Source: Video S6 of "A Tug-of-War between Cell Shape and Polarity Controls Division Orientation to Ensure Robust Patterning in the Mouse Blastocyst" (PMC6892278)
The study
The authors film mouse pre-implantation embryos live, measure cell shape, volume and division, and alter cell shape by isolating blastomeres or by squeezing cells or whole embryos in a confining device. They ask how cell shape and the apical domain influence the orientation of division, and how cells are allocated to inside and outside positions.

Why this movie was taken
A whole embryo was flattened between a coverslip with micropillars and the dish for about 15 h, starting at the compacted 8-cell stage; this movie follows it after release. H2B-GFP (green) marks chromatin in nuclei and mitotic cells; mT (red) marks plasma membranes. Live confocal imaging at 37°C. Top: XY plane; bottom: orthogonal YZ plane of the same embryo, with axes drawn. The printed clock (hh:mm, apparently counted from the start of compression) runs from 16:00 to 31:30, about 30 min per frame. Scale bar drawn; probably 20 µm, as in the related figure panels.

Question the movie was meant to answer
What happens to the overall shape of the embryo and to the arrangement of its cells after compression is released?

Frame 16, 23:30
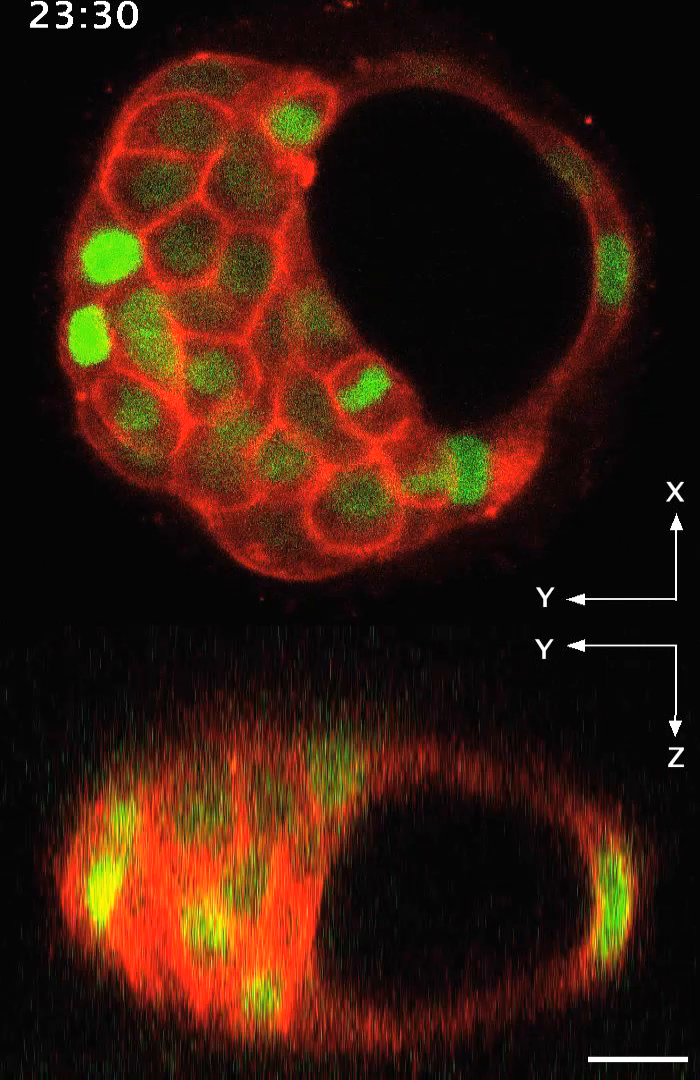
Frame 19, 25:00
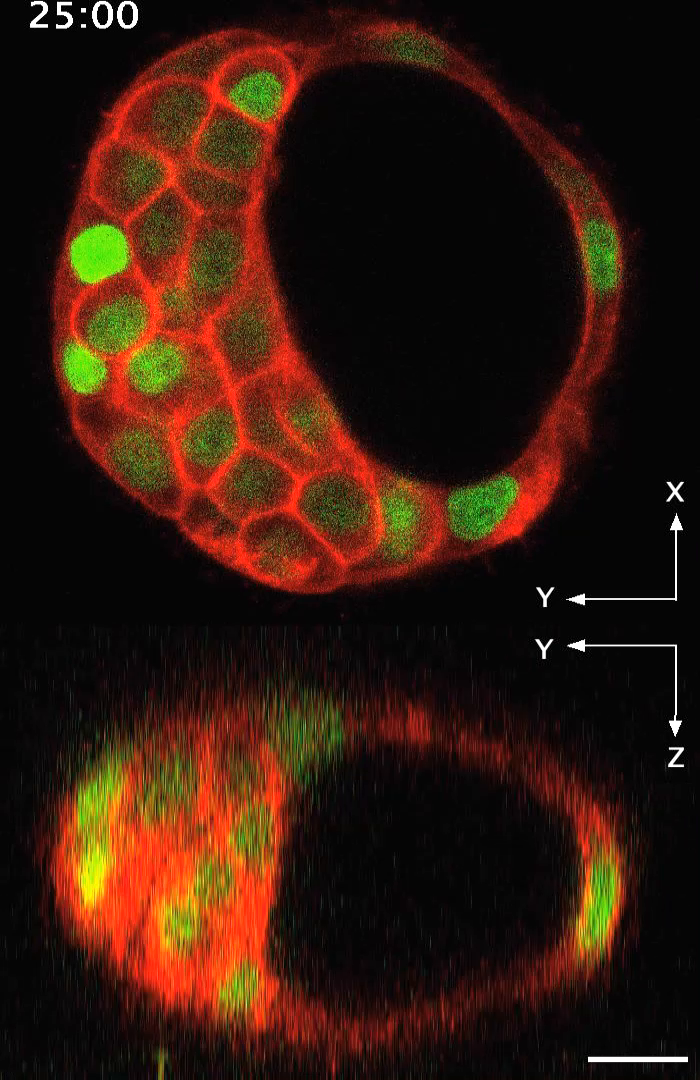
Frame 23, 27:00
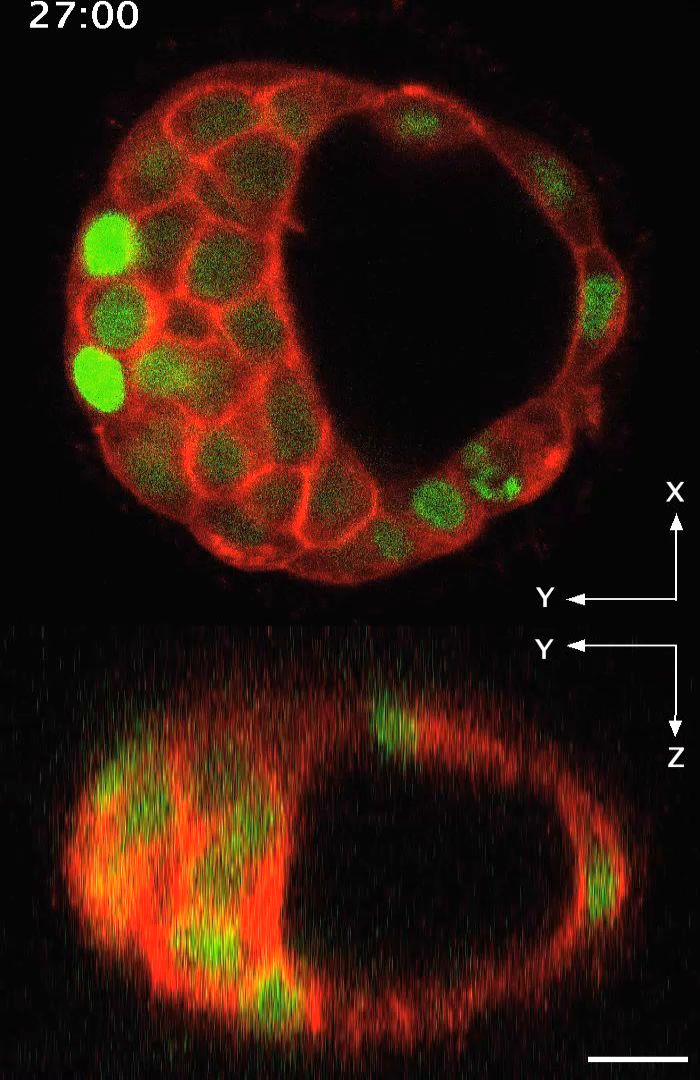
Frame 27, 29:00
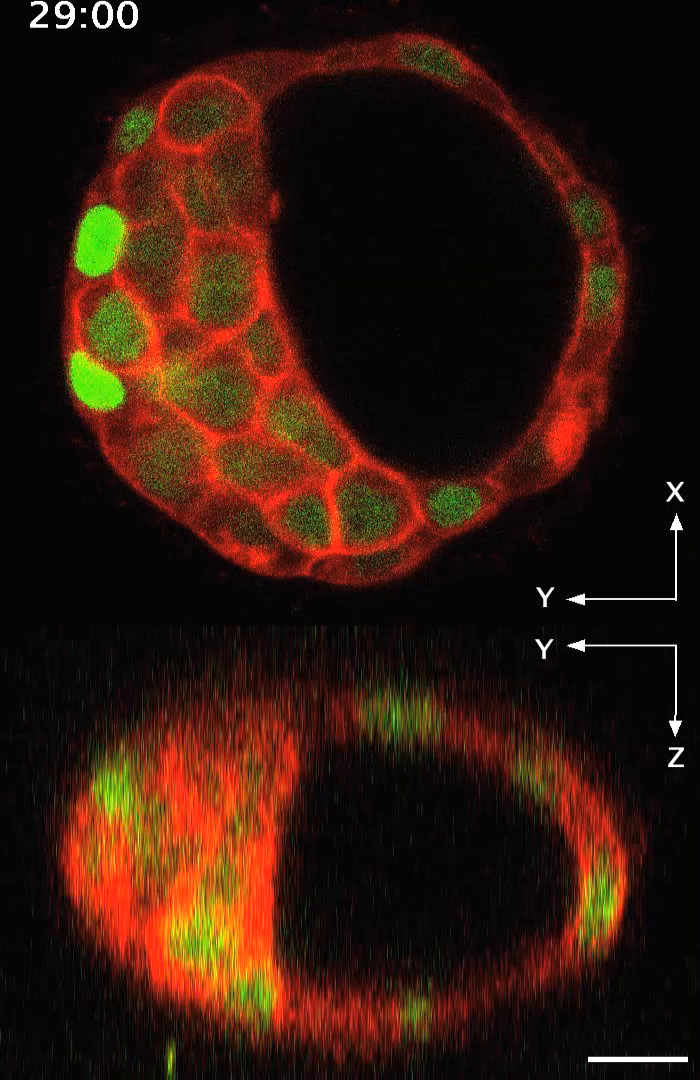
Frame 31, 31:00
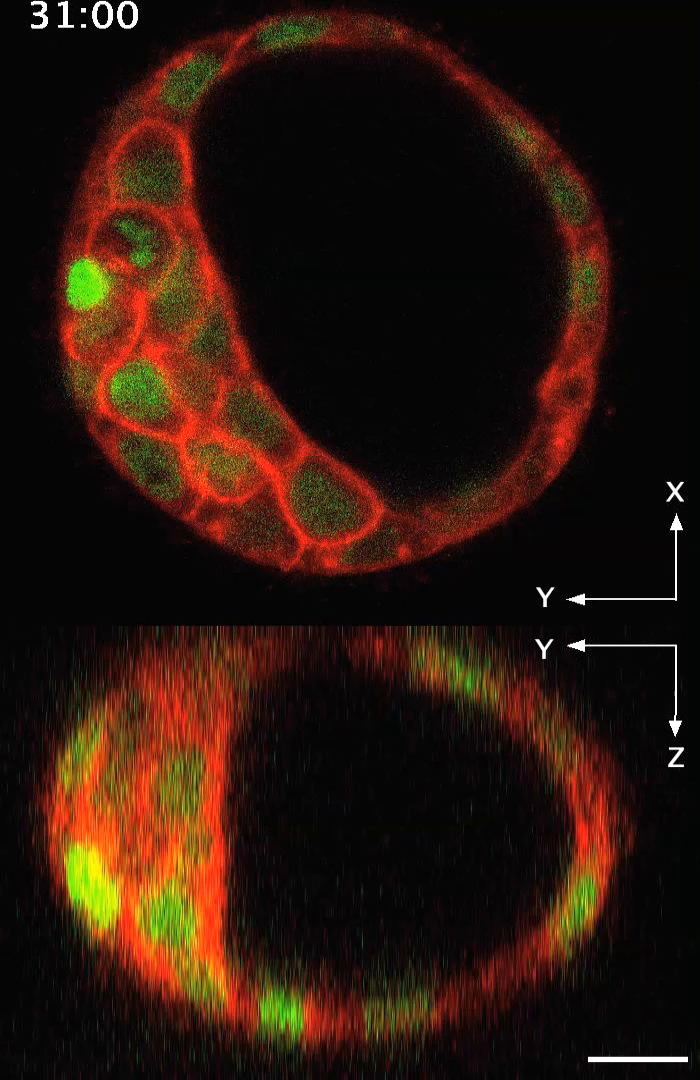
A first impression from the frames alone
The flattened embryo rounds with cavity filling, not with release or the burst of divisions, and thins again when the cavity deflates. Seen: little thickening during 16:00-23:30 despite many divisions; thickness rises as the cavity expands to 26:30, falls by nearly a tenth in the collapse and rises again on refilling. Inference: the cell mass behaves as plastic on the scale of hours after 15 h of compression, and fluid pressure supplies the rounding force. The natural deflation works as an unplanned perturbation. Axial blur and the cut-off top limit the measurement.

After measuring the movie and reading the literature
Flattened embryo's rounding only partly follows its cavity
In one filmed mouse embryo released after 15 hours of squeezing, thickness rose with the fluid cavity, fell when the cavity partly emptied and rose on refilling, but some rounding came before the cavity was large and the first large filling widened the embryo before thickening it.

What could not be tested comes first: nothing here blocks the cavity or the divisions, there is one collapse in one embryo, and the non-compressed control in Video S7 was measured too noisily to serve. Cause therefore stays open.

What is seen is a real rise, fall and rise of thickness. Height goes from about 61 µm at 16:30 to 69 at 23:30 and 82 at 26:30, drops to 72 as the cavity roughly halves in area, and reaches 86 on refilling. All four edge definitions agree. Blur adds about 10 µm to the paper's values.

The title claim, rounding with filling and not with release, is too strong. The device gap was 30 µm and release came an hour before imaging, yet this embryo is already 48 µm high at 16:00: across embryos, about a third to nearly half of the height gain comes before the movie. Two of two filmed embryos then round somewhat while the cavity is absent or small, and all three compressed embryos in Fig 6C fall well below their start by 21 h.

Nor does filling simply round. From 21:00 to 24:00 the cavity grows sixfold in XY, but the embryo mainly widens and its aspect ratio rises. Rapid thickening starts when the gap to a fixed ring of specks, probably the zona, has fallen from about 13 to 3 µm. Against this as a full explanation, thickening on refilling starts before the gap has closed.

The collapse cuts both ways. Height falls 12%, so the filled cavity supports part of the shape, but x shrinks about as much as z, so this is deflation more than re-flattening. At matched cavity size the embryo is rounder than before by 0.15-0.23 in aspect ratio for about two hours, well above noise; by 29:30 the difference has nearly gone. That speaks against a permanent change.

The main interpretation is already in the Discussion: the pressurized cavity brings about the spherical shape, with heights and aspect ratio in Fig 6. A zona limit on blastocyst shape is known from Myh9 mutants. What may be new is small: widening before thickening, and short-lived dependence on history, in one embryo. A test would be 3D aspect ratio against cavity volume in released embryos with and without zona, with and without puncture.

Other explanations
1. First reader's version (rounding by filling, not by release; plastic cell mass): for, r = 0.96 and collapse/refill; against, stage a, stage b, widening during filling. About 15% as stated. Plasticity itself untested.
2. In-plane barrier: a fixed ring of specks, probably the zona (identity unproven; the words zona and pellucida were not found in the paper). Measured in 32 of 32 frames, the embryo-to-ring gap falls from about 12.7 to 3.0 µm by 24:00, stays 2.7-3.2 µm while thickening is fastest, opens to 4.8 µm on collapse and closes again by 29:30. For: timing in first filling (0.7 then 4.8 µm/h). Against: on refilling the embryo thickens from 28:00, before the gap is fully closed; blur sets a floor to the gap. About 45%.
3. Divisions and inward movement drive stage b: both reported by the paper; not separable here. About 40% as contributor.
4. Artefact of blur, attenuation or section rotation: under 10% for the main rise and fall, since in-plane cavity and x width change too; about 25% for the hysteresis, because one plane stands in for 3D volume.

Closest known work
Nearest: PMC6892278 (source, opened) makes the central claim. Left as new: only the collapse and refill as a test, the widening before thickening, and the temporary hysteresis, in one embryo.
PMC8096435 (opened in passages): a large lumen brings the embryo into contact with the zona, and zona shape correlates with blastocyst shape (r = -0.739); the same idea as rival 2, in Myh9/Myh10 mutants rather than released embryos.
PMC6912163 (opened in passages): needle deflation of the lumen, read out as cell fate and sorting.
PMC11906357 (opened in passages): says cavity expansion and collapse change embryo shape; different question.
Chan et al. 2019: cited by the source, not opened.

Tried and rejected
First segmentation broke open around the cavity, replaced in 13 and 20. Two embryo-to-ring gap attempts failed (28, 34); their correlations are discarded, and the radial version in a check replaced them. My earlier idea of a lasting ratchet was narrowed after a check. The negative control failed: the non-compressed embryo in mmc8 gives YZ axis ratios from 1.15 to 1.76 with no clear trend, against about 1.0 in Fig 6C, so absolute ratios from that movie are not trusted; the mmc8 compressed trend is steady over 10 frames at the two lower edge thresholds, noisier at the third. Eight literature searches gave no other paper on shape recovery after whole-embryo compression.

